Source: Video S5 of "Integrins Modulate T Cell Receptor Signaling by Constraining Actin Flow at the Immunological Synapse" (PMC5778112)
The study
The authors place T cells on glass or lipid bilayers coated with anti-CD3 antibody (OKT3, which stimulates the T cell receptor), with or without the integrin ligands ICAM-1 (binds LFA-1) or VCAM-1 (binds VLA-4). They study how integrin engagement relates to actin dynamics and receptor signalling at the contact site (the immunological synapse).

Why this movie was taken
It is one of a set comparing ligand coatings in primary cells. It shows a primary human CD4+ T cell blast expressing GFP–Lifeact (green, labels F-actin) on a glass coverslip coated with immobilised anti-CD3 plus VCAM-1. Spinning disk confocal; each frame is a rendered stack of three planes 0.25 µm apart near the coverslip. Single panel, no clock. The methods give one stack every 1–2 s for 4 min, starting at least 3–5 min after cells were added; the exact interval here is not stated. Playback is 20× real time. Scale bar 10 µm. The paper calls the outer 20% of the contact radius the lamellipodial region.

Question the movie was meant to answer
How does the F-actin network behave over time in different parts of the contact when VCAM-1 is present with anti-CD3, for comparison with other coatings?

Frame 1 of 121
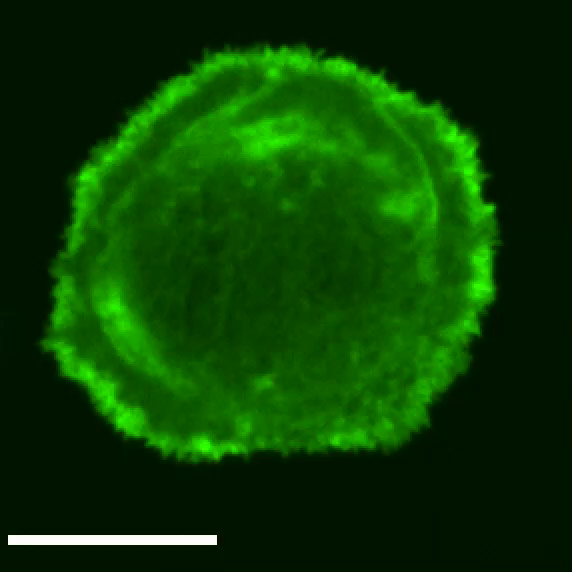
This T cell has mistaken a coated coverslip for an antigen-presenting cell. Immobilised OKT3 engages its TCR–CD3 complexes and VCAM-1 engages the integrin VLA-4, so the cell flattens and builds a synapse-like contact. In T cells generally, TCR signalling through WAVE2 and Arp2/3 drives branched actin assembly at the edge; the network flows inward, formin-made filaments are bent into myosin II-rich arcs, and actin is disassembled toward the centre. That flow can load integrins and carry receptor microclusters inward, while ligand-bound integrins may act as a clutch that slows it. The movie asks how VLA-4 engagement shapes this traffic.

The cell is already fully spread, about 20 µm across and nearly round, as expected several minutes after plating. Lifeact concentrates in a spiky rim roughly 1–1.5 µm wide around almost the whole perimeter, consistent with a dense lamellipodial network. Just inside lies an F-actin-poorer band, then thin curved bundles running roughly parallel to the edge, probably arcs, and broader patches of denser F-actin. These are uneven around the cell; the centre is actin-poor apart from small foci. One frame cannot show whether any of this is flowing, or whether the edge is advancing or holding.

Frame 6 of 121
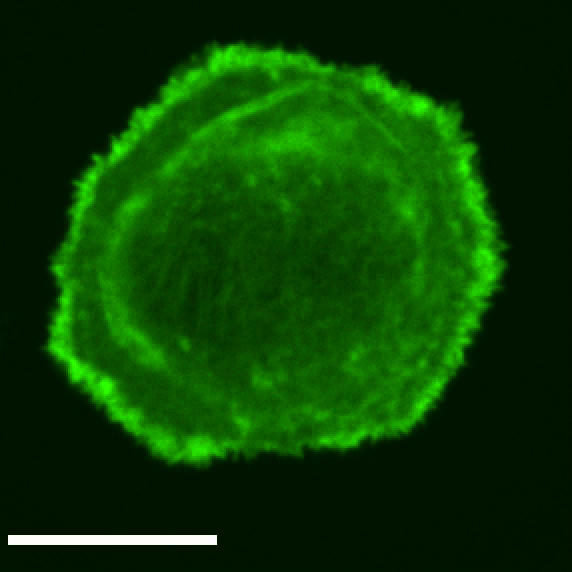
The T cell keeps its spread contact while remodelling the F-actin inside it, fastest in the bundles behind the rim. If the 121 frames span the full 4 min, this took about 10 s. The long arc on the upper right becomes wavy as its lower part moves inward by up to about 1 µm and fades, leaving a short, faint segment; this suggests uneven pull and lost tension, followed by severing or disassembly. On the upper left, the neighbouring arc becomes brighter and more continuous and sits about 0.3–0.5 µm farther in, consistent with inward movement and bundling, probably by myosin II, which is not labelled here.

The denser patches beside the arcs dim, while the gap between rim and arc on the right fills with diffuse F-actin, either flowing in from the rim or assembled locally. The rim persists almost all around, but its edge advances by roughly a third of a micron on the right and draws back by up to half a micron on the lower right, so protrusion is local. The interval alone cannot show whether VLA-4 slows any flow.

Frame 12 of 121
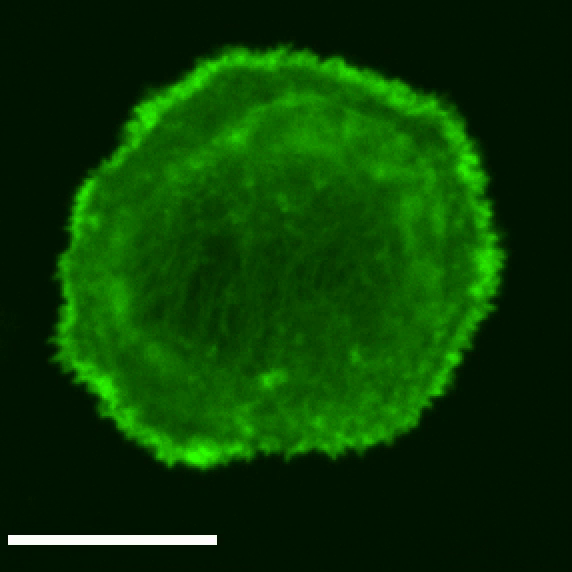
The T cell completes one round of arc assembly and turnover behind an edge that largely holds its place. On the upper left, separate bundle segments first join into one continuous arc that straightens and sits farther from the rim, supporting the earlier reading of inward movement and bundling under contractile tension. The arc then dims, breaks into foci and is reduced to blurred patches. It moves steadily while fading, and its remnants lie 0.5–0.9 µm farther in, roughly 0.06 µm/s if the movie spans 4 min; the unbroken path favours transport over reassembly at a new place. Severing by cofilin or loss of crosslinking could dissolve the arc, but neither is labelled.

As the arc breaks up, the F-actin-poor band outside it fills with diffuse network, probably newly supplied from the rim. There the rim thins into a small notch between two brighter stretches; the notch becomes shallower, but part of the edge settles up to half a micron farther in, so edge assembly is also locally uneven. A focus nearer the lower edge brightens, possibly a local site of actin nucleation.

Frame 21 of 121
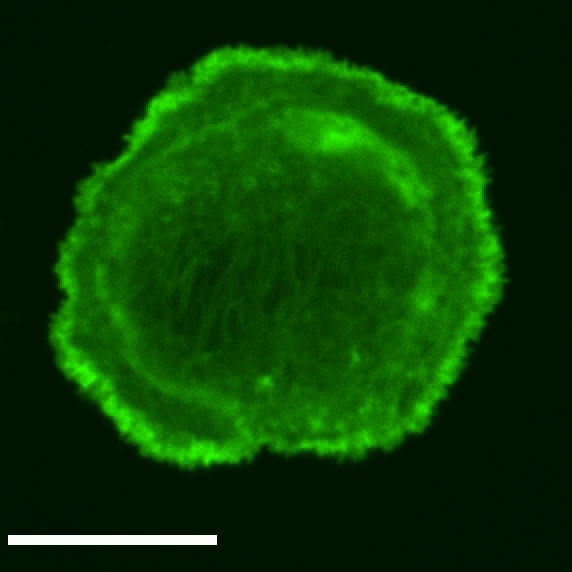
The T cell starts a new round of arc assembly, now in several sectors at once, and gathers loose F-actin into contracted bundles. On the upper right, diffuse patches and parallel strands merge into a compact, much brighter crescent, while the F-actin-poor band outside it widens from about 1 to 2 µm. With the rim nearly stationary, this fits inward compaction of existing network, probably by myosin II and crosslinkers, though local polymerisation could add to the brightness.

On the upper left, where the last arc dissolved, a thin straight arc forms, moves inward by somewhat under 1 µm and fades. On the lower left, a fresh arc appears near the rim and lengthens into a smooth curve while travelling roughly 0.6 µm inward, so new arcs are mobile from early on. A small notch opens in the rim near its end, perhaps because the arc pulls there or edge assembly lapses.

Two foci in the lower interior barely move, so they are not swept along with the arcs; they may be WASp-dependent actin foci at TCR microclusters, described in other T cells (PMC4355629).

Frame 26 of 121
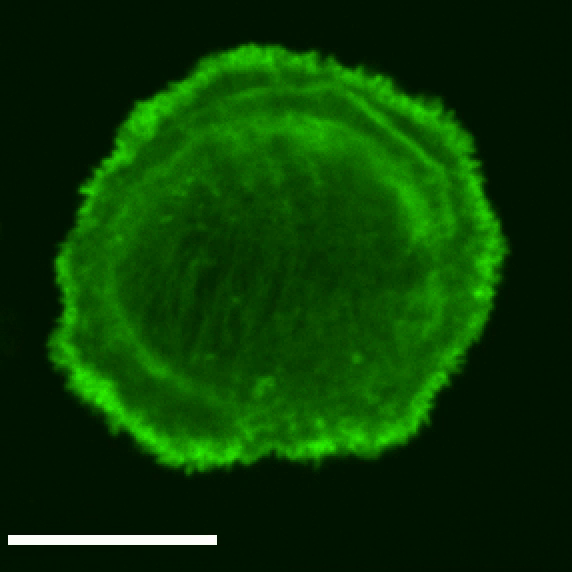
The T cell lays down a second generation of arcs behind its rim before the first has gone, so arc assembly is staggered. On the upper right, the F-actin-poor band outside the old crescent is empty at first. A faint straight strand then appears there, just inside the rim, sharpens within a few frames and joins a fainter segment across the top at a slight kink. It is already moving when it becomes visible, about 0.3–0.4 µm inward as it brightens, or roughly 0.07–0.1 µm/s if the movie spans 4 min. The arc therefore seems to be bundled while flowing from the base of the lamellipodium. In other T cells, formin-made filaments start at the distal edge and myosin II gathers them into arcs as they reach the inner zone (PMC5560663), which would fit.

Meanwhile the old crescent dims. Its upper part fades where it lies, suggesting disassembly or loosening, while its flank shifts inward by up to about 0.6 µm, so removal and transport occur side by side. Its subunits might feed the new arc, but Lifeact cannot show this.

The lower-left arc shifts slightly inward and loses its lower end. The rim largely holds its place as nearby notches become shallower, and the two lower interior foci stay put.

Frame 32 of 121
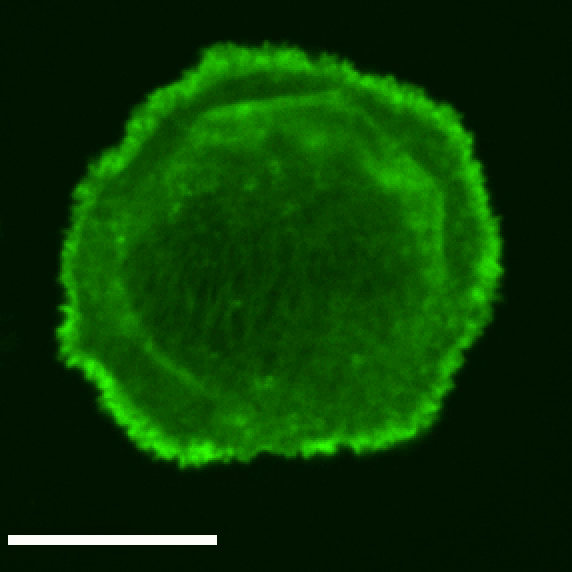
The T cell keeps pulling its newest arc inward and, on the lower left, draws back part of its edge. The strand beneath the upper rim continues the inward travel it began as it formed. Its top segment brightens, straightens and moves about 0.5 µm inward, widening the F-actin-poor band outside it. Its right-hand segment fades as it nears the old crescent, which gains a sharp outer border there. The two networks probably merge, pulled together by myosin II and crosslinkers. The right part of the old crescent thus escapes disassembly and is probably reinforced.

On the lower left, the rim thins, falls back by up to about 1 µm into a concave stretch, then thickens again, while the nearby arc sharpens into a thin, straight line and then dims. The arc's tension may pull the edge in, or local Arp2/3-driven assembly may lapse while flow continues. VLA-4 attachment could also have weakened, but adhesion is not labelled. The lower interior foci dim without travelling.

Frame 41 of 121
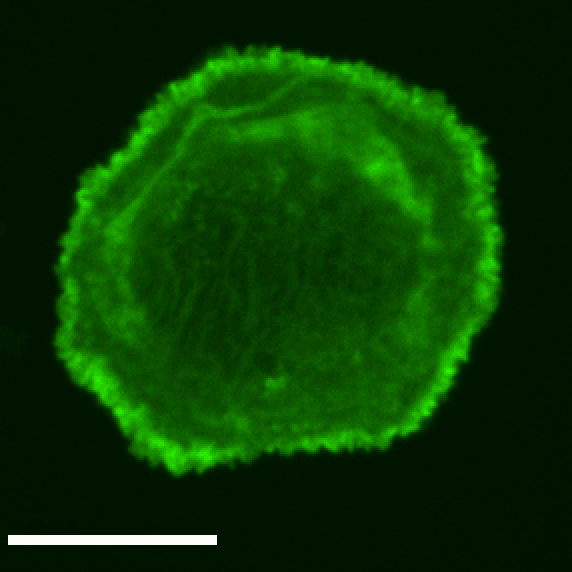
The T cell launches a third arc generation on the upper left while the older bundles move inward. A faint strand appears just inside the rim, sharpens within a few frames and lengthens across the top, where it kinks, sags toward the older arc and ends near the rim. That shape suggests a flexible bundle held at some points and pulled at others, probably by myosin II and crosslinks.

The older top arc moves about 1 µm inward, roughly 0.06 µm/s if the movie spans 4 min, while blurring and dimming. The right crescent compacts into a bright wedge that reaches toward this arc, supporting the merger reading, but its lower tail fades and breaks up. Contraction and disassembly thus run side by side within one structure.

On the lower left, the arc dissolves and the concave edge then largely fills back out. This order fits the arc having held the edge in, though renewed Arp2/3-driven assembly alone could explain it. One lower interior focus stays in place.

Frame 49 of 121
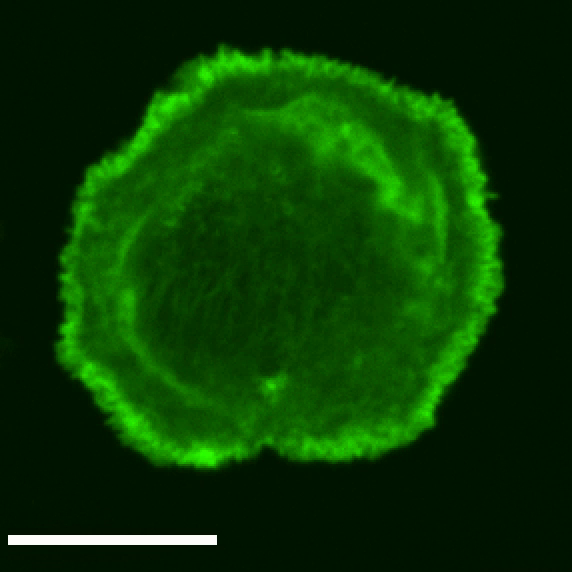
The T cell now condenses a long left-hand arc from looser network several microns inside its edge, while the third-generation strand runs its course. On the upper left, that strand loses its kink, moves 1 µm or more inward and blends with the older top arc. Its left part then fades, probably through severing or lost crosslinking, while its upper part persists as a short connection to the right crescent.

On the left, diffuse patches gather into a long curved arc about 3 µm from the edge. That diffuse network has itself been creeping inward from nearer the rim, so bundling can come late, after the material has flowed in. Another strand sharpens outside the crescent and is already moving inward, while the crescent compacts into a brighter wedge.

The upper-left edge dips by about half a micron, then rebounds past its starting point, leaving a shallow concavity beside the renewed protrusion. It therefore does not simply follow the fading arc; swings in local actin assembly or adhesion may matter more. A sharp notch opens in the lower rim, partly because the neighbouring edge advances. The persistent focus just inside brightens without travelling.

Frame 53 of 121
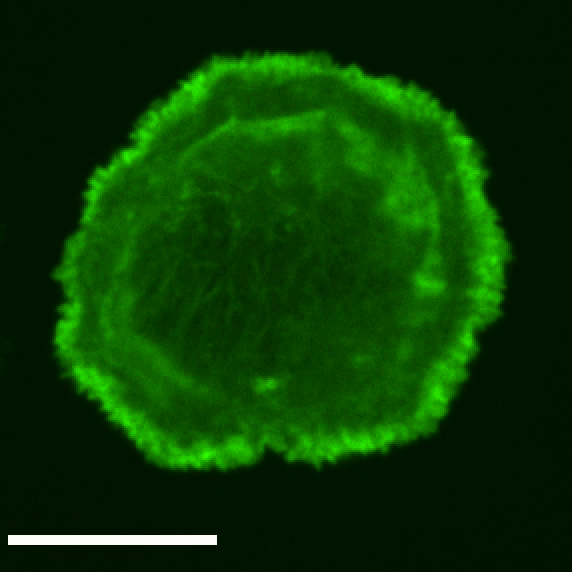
The T cell re-tensions its upper arc while the right crescent loosens, so contraction and relaxation run side by side over about 8 s if the movie spans 4 min. The short connection flattens from a hump into a taut, straight bundle, up to about 0.8 µm farther in. It meets a newly sharpened strand on the upper left at an angular corner with a short spur, suggesting crosslinked bundles pulled in different directions, probably by myosin II.

The crescent separates from this bundle, dims and broadens toward the outer strand, perhaps released from tension, while that strand moves about 0.2–0.3 µm inward to meet it. At the strand's lower end, a focus brightens, either gathered network or local nucleation.

The left arc blurs into a wide band. The upper edge draws back by up to half a micron and the upper-left concavity evens out, while the lower notch and nearby focus persist.

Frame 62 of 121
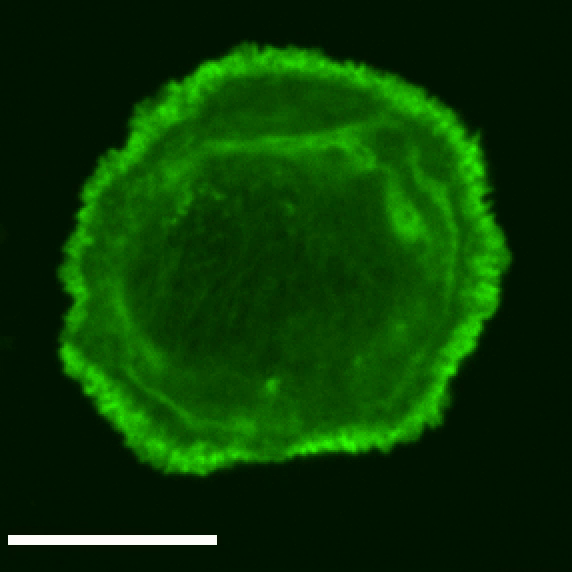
The T cell reels its upper arc farther inward while replacing the outer strand on the right. Over about 18 s, if the movie spans 4 min, the upper bundle lengthens and moves roughly 1 µm inward, leaving a broad F-actin-poor band as the top edge advances slightly. The right crescent quickly recondenses into a compact teardrop, so its loosening was only brief. A narrow link to the upper arc first sharpens, then thins almost to a gap: probably myosin II-driven compaction, followed by severing or stretching.

The outer strand fades with its terminal focus, which favours transiently gathered network over a stable nucleation site. Diffuse F-actin fills the zone behind the rim, and within a few frames a new, partly wavy arc condenses there, farther out than its predecessor. Another forms on the lower left, again near the lamellipodial base.

The lower notch closes early, though the rim there remains thin; the nearby focus rounds up but stays put.

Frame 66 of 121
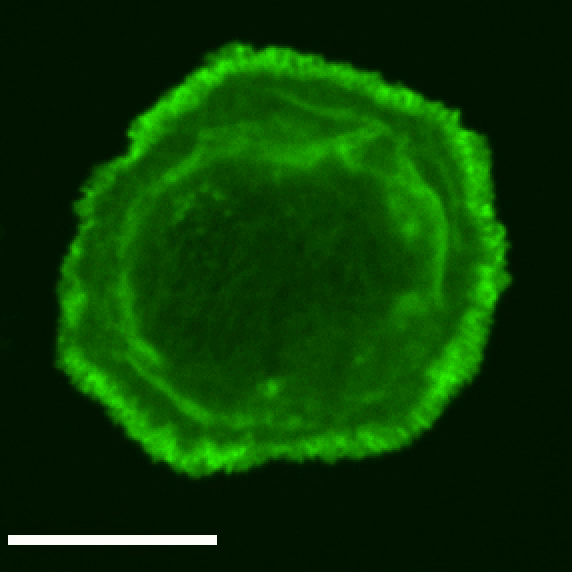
The T cell links its separate bundles into a nearly continuous actomyosin-like ring, over about 8 s if the movie spans 4 min. On the left, diffuse F-actin sharpens into a curved arc joining the upper bundle to the thickened lower-left arc, so the ring is assembled from sectors made at different times. On the right, the wavy outer arc smooths into a taut bow and shifts up to about 0.5 µm inward, as expected if myosin II, unlabelled here, takes up slack.

Inside that bow, the teardrop dims and spreads into diffuse network, leaving a small focus, which suggests loosening or disassembly. The upper bundle also broadens and frays at its right end, but still reaches the right arc through faint strands, so that link was probably stretched rather than fully severed. Near the top rim, a fresh strand appears outside the old bundle and meets its frayed corner.

The left edge fills out and the lower rim thickens, consistent with renewed local Arp2/3-driven assembly. The lower focus stays put.

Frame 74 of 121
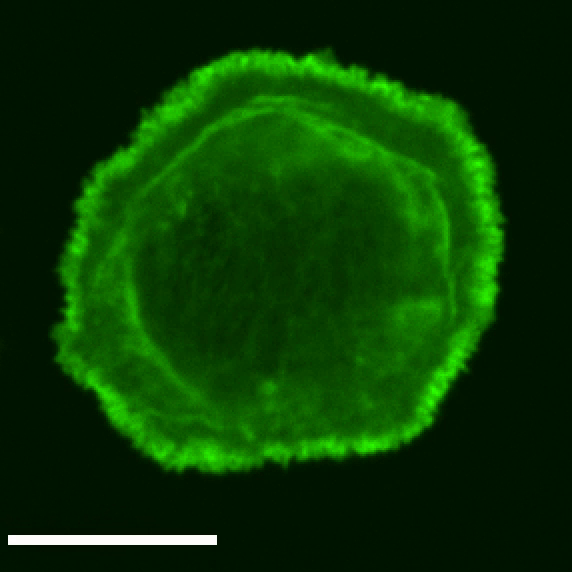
The T cell replaces the upper and right parts of its ring with a new arc farther out, over about 16 s if the movie spans 4 min. The ring I described was therefore transient. The fresh top strand lengthens and joins a second strand that appears just outside the right bow, then the arc extends across the upper left, up to about 2 µm outside the old bundle. That bundle and the bow blur into diffuse network, consistent with severing or lost crosslinking.

The new arc's upper-right part moves roughly 0.7 µm inward and draws to a sharp corner, while its right limb straightens and shifts about 0.4–0.5 µm. The whole arc is thus in motion, but at uneven rates, so pull, or anchorage, differs along it. F-actin just inside splits into a narrow loop, perhaps partly debundled filaments.

On the lower left, the older arc shifts inward, probably by myosin II contraction, as a wavy strand forms outside it. The lower-right rim thins and retracts by about half a micron; the lower focus dims in place.

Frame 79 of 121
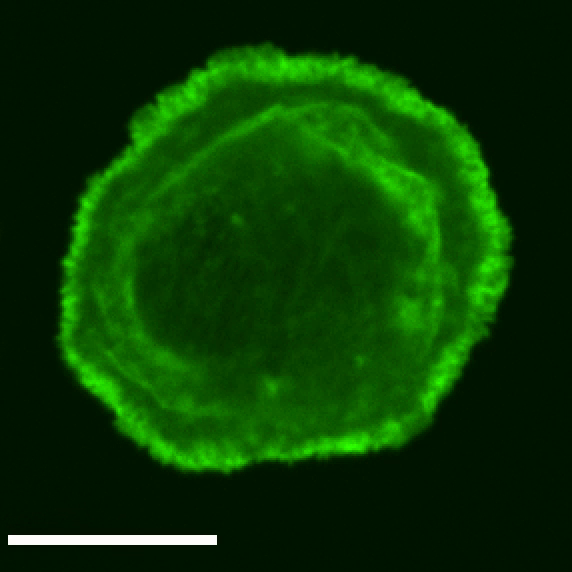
The T cell compacts its upper-right arc into a dense wedge while starting the next strand outside it, over about 10 s if the movie spans 4 min. I had the narrow loop as partly debundled filaments, but it fills and merges with the arc into one bright band, so it was more likely network being gathered. The right limb and the corner both travel roughly 0.5 µm inward, so this part of the arc moves nearly as a unit. The upper-left arc moves in by a similar distance and meets the band at a sharp corner, suggesting crosslinked bundles under uneven pull, probably from myosin II. Outside that junction, diffuse F-actin appears first, then a bowed strand sharpens within it.

On the lower left, the inner arc blurs as it loosens or disassembles. The wavy strand dims while drifting about 0.5 µm inward, and a straighter one appears nearer the rim, so transport and replacement go together.

The right edge advances by up to about 0.5 µm and the top slightly less, whereas the upper-right edge between them and a left-hand bulge retract by up to about half a micron. The lower focus brightens in place.

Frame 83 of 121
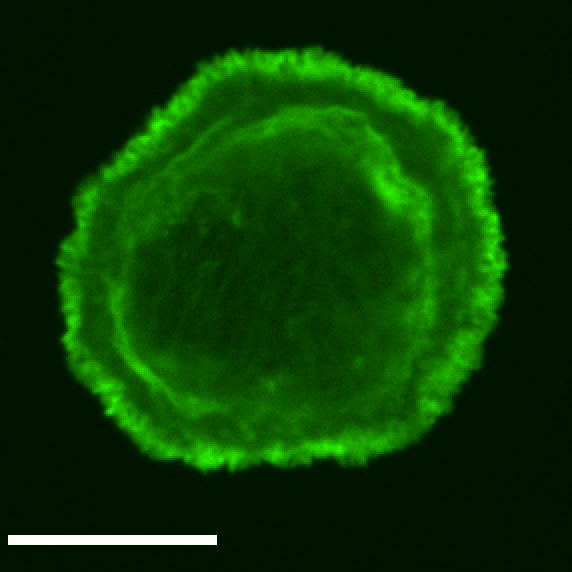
The T cell pushes its lower-right edge out while closing its lower-left arc into one bundle, over about 8 s if the movie spans 4 min. Where the rim had thinned and retracted, the edge advances up to about 0.5 µm. The rim there widens by roughly a third to a half while its inner border barely moves, as expected if Arp2/3-driven assembly temporarily outpaces inward flow. The upper-left bulge retracts by a similar distance, so protrusion remains local.

On the lower left, separate faint strands join into a continuous, brighter arc that moves roughly 0.3–0.7 µm inward, probably bundled by myosin II. Near-rim strands there are therefore transported as well as replaced.

At the top, the sharp corner disappears: the inner branch dissolves, and the bowed strand carries the link to the wedge, which compacts further. The upper-left arc frays as a new strand forms outside it. The right limb shifts about 0.5 µm inward but blurs, suggesting loosening alongside transport. The lower focus dims in place.

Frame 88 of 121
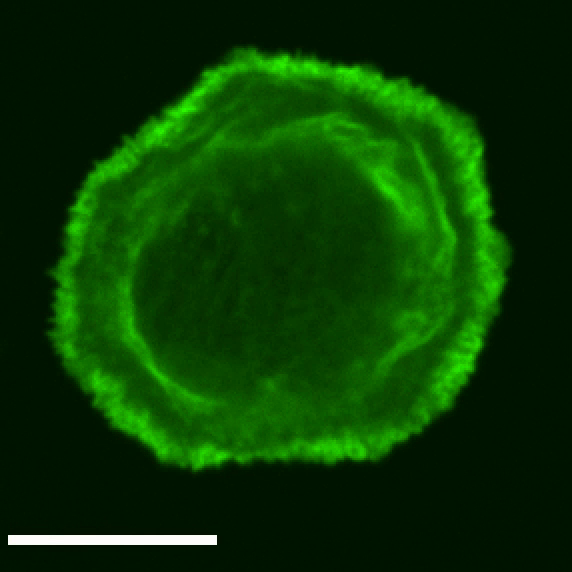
The T cell starts another arc generation on the right, bundling F-actin close behind the rim while the older limb inside dissolves, over about 10 s if the movie spans 4 min. Diffuse F-actin enters the poorer band, then aligns within two or three frames into a continuous strand. This straightens and brightens while moving about 0.5 µm inward, roughly 0.06 µm/s, and a sharp kink appears at its lower end. The strand is thus bundled from network already flowing away from the rim, then tensioned between crosslinked or anchored points; myosin II is the likely source of pull.

The neighbouring wedge narrows and its outer side frays, so compaction and loosening coexist. On the lower right, the widened rim thins again from its inner side while the edge holds, and loose network farther in gathers into a looped strand. The protrusive surplus was thus brief, and some may have fed this strand.

The lower-left arc shifts about 0.6 µm inward as the left edge advances slightly, so inward flow there doesn't require edge retraction. The lower focus persists in place.

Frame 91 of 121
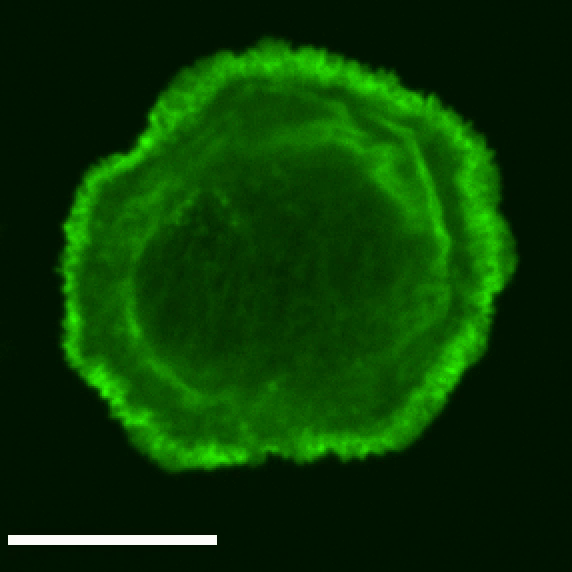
The T cell extends its edge across much of the top and right while its older inner arcs fade, over about 6 s if the movie spans 4 min. The upper-left edge bulges outward by up to about 0.7 µm in the last few seconds and its rim widens, as expected if Arp2/3-driven assembly outpaces inward flow. The right edge advances by roughly half a micron, forming a small knob, while the left edge falls back by a similar amount and a concavity persists beside the new bulge. Protrusion is therefore sector-specific.

Inside, most older bundles fade nearly in place: the wedge, the lower-left arc and the looped lower-right strand, which was short-lived. Disassembly or lost crosslinking explains this better than transport. Arc building does not stop, however: a faint new strand leaves the base of the upper rim and moves inward while that edge protrudes, so protrusion and arc supply are not alternatives here. The right arc persists, moves about 0.3 µm inward and forms an angular upper corner, probably under myosin II tension.

Small foci brighten at the upper-left inner border; they may be arc remnants or new nucleation sites. The lower focus stays put.

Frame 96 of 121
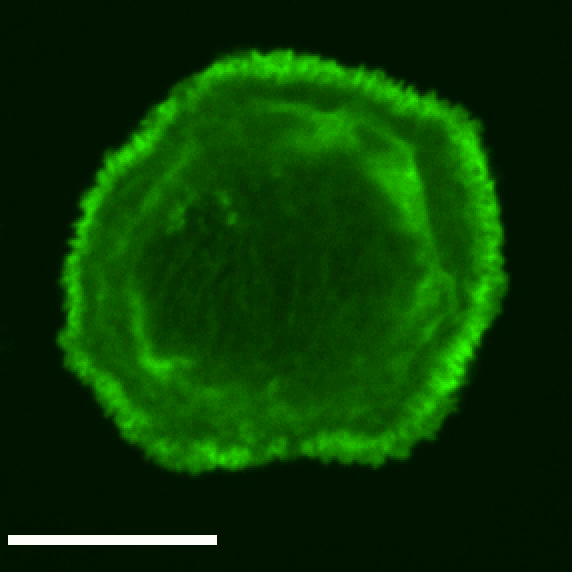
The T cell reverses the spreading burst on its upper and right sides and resumes compaction inside, over about 10 s if the movie spans 4 min. The top edge, the upper-left bulge and the right-hand knob fall back by about 0.3–0.5 µm as the upper-left concavity partly fills, so the outline evens out. The lower-right edge advances by up to about 0.5 µm, perhaps because Arp2/3-driven assembly shifts between sectors.

On the right, the arc straightens and moves 0.5–0.8 µm inward, widening the F-actin-poor band outside. Network inside it condenses into a brighter wedge, and its lower end forks at an angular junction, probably under myosin II tension. I had the wedge and lower-left arc dissolving; instead the wedge recondenses, and part of that arc contracts into a short, bright hook.

The upper-left interior foci brighten and enlarge with little travel, favouring local nucleation over arc remnants, while a new arc sharpens outside them.

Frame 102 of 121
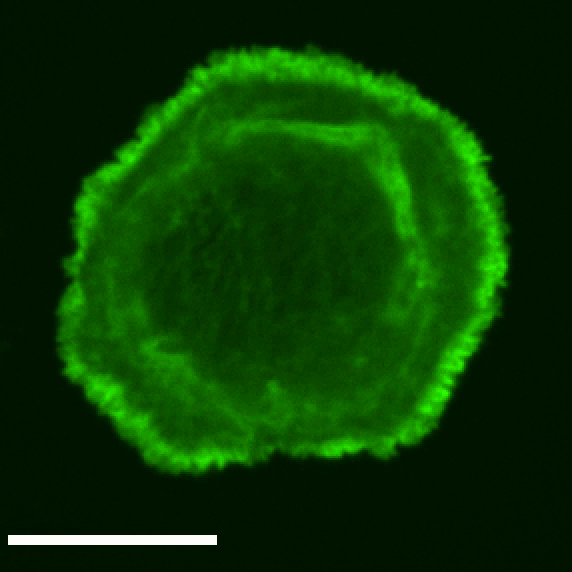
The T cell tightens its upper and right bundles into one angular arc and draws it inward, over about 12 s if the movie spans 4 min. The top patch condenses into a straight bundle and moves roughly 0.8 µm inward. The actin-poor opening between it and the right wedge closes, and the two meet at a sharp corner. The wedge narrows as its outer border moves in by about 0.6 µm, and the fork below it collapses. Because the rim there moves little, the widening F-actin-poor band reflects inward compaction, probably by myosin II and crosslinkers; faint diffuse F-actin begins to refill it.

On the upper left, the interior foci dim in place without being carried inward, as expected if they are local sites whose assembly fluctuates. The lower-left hook loosens into a broader patch, while a thin strand extends from it toward the persistent lower focus.

The lower-right and upper-right edges give back about 0.5 µm of their recent advance, and a small notch opens on the left, so edge assembly remains locally uneven.

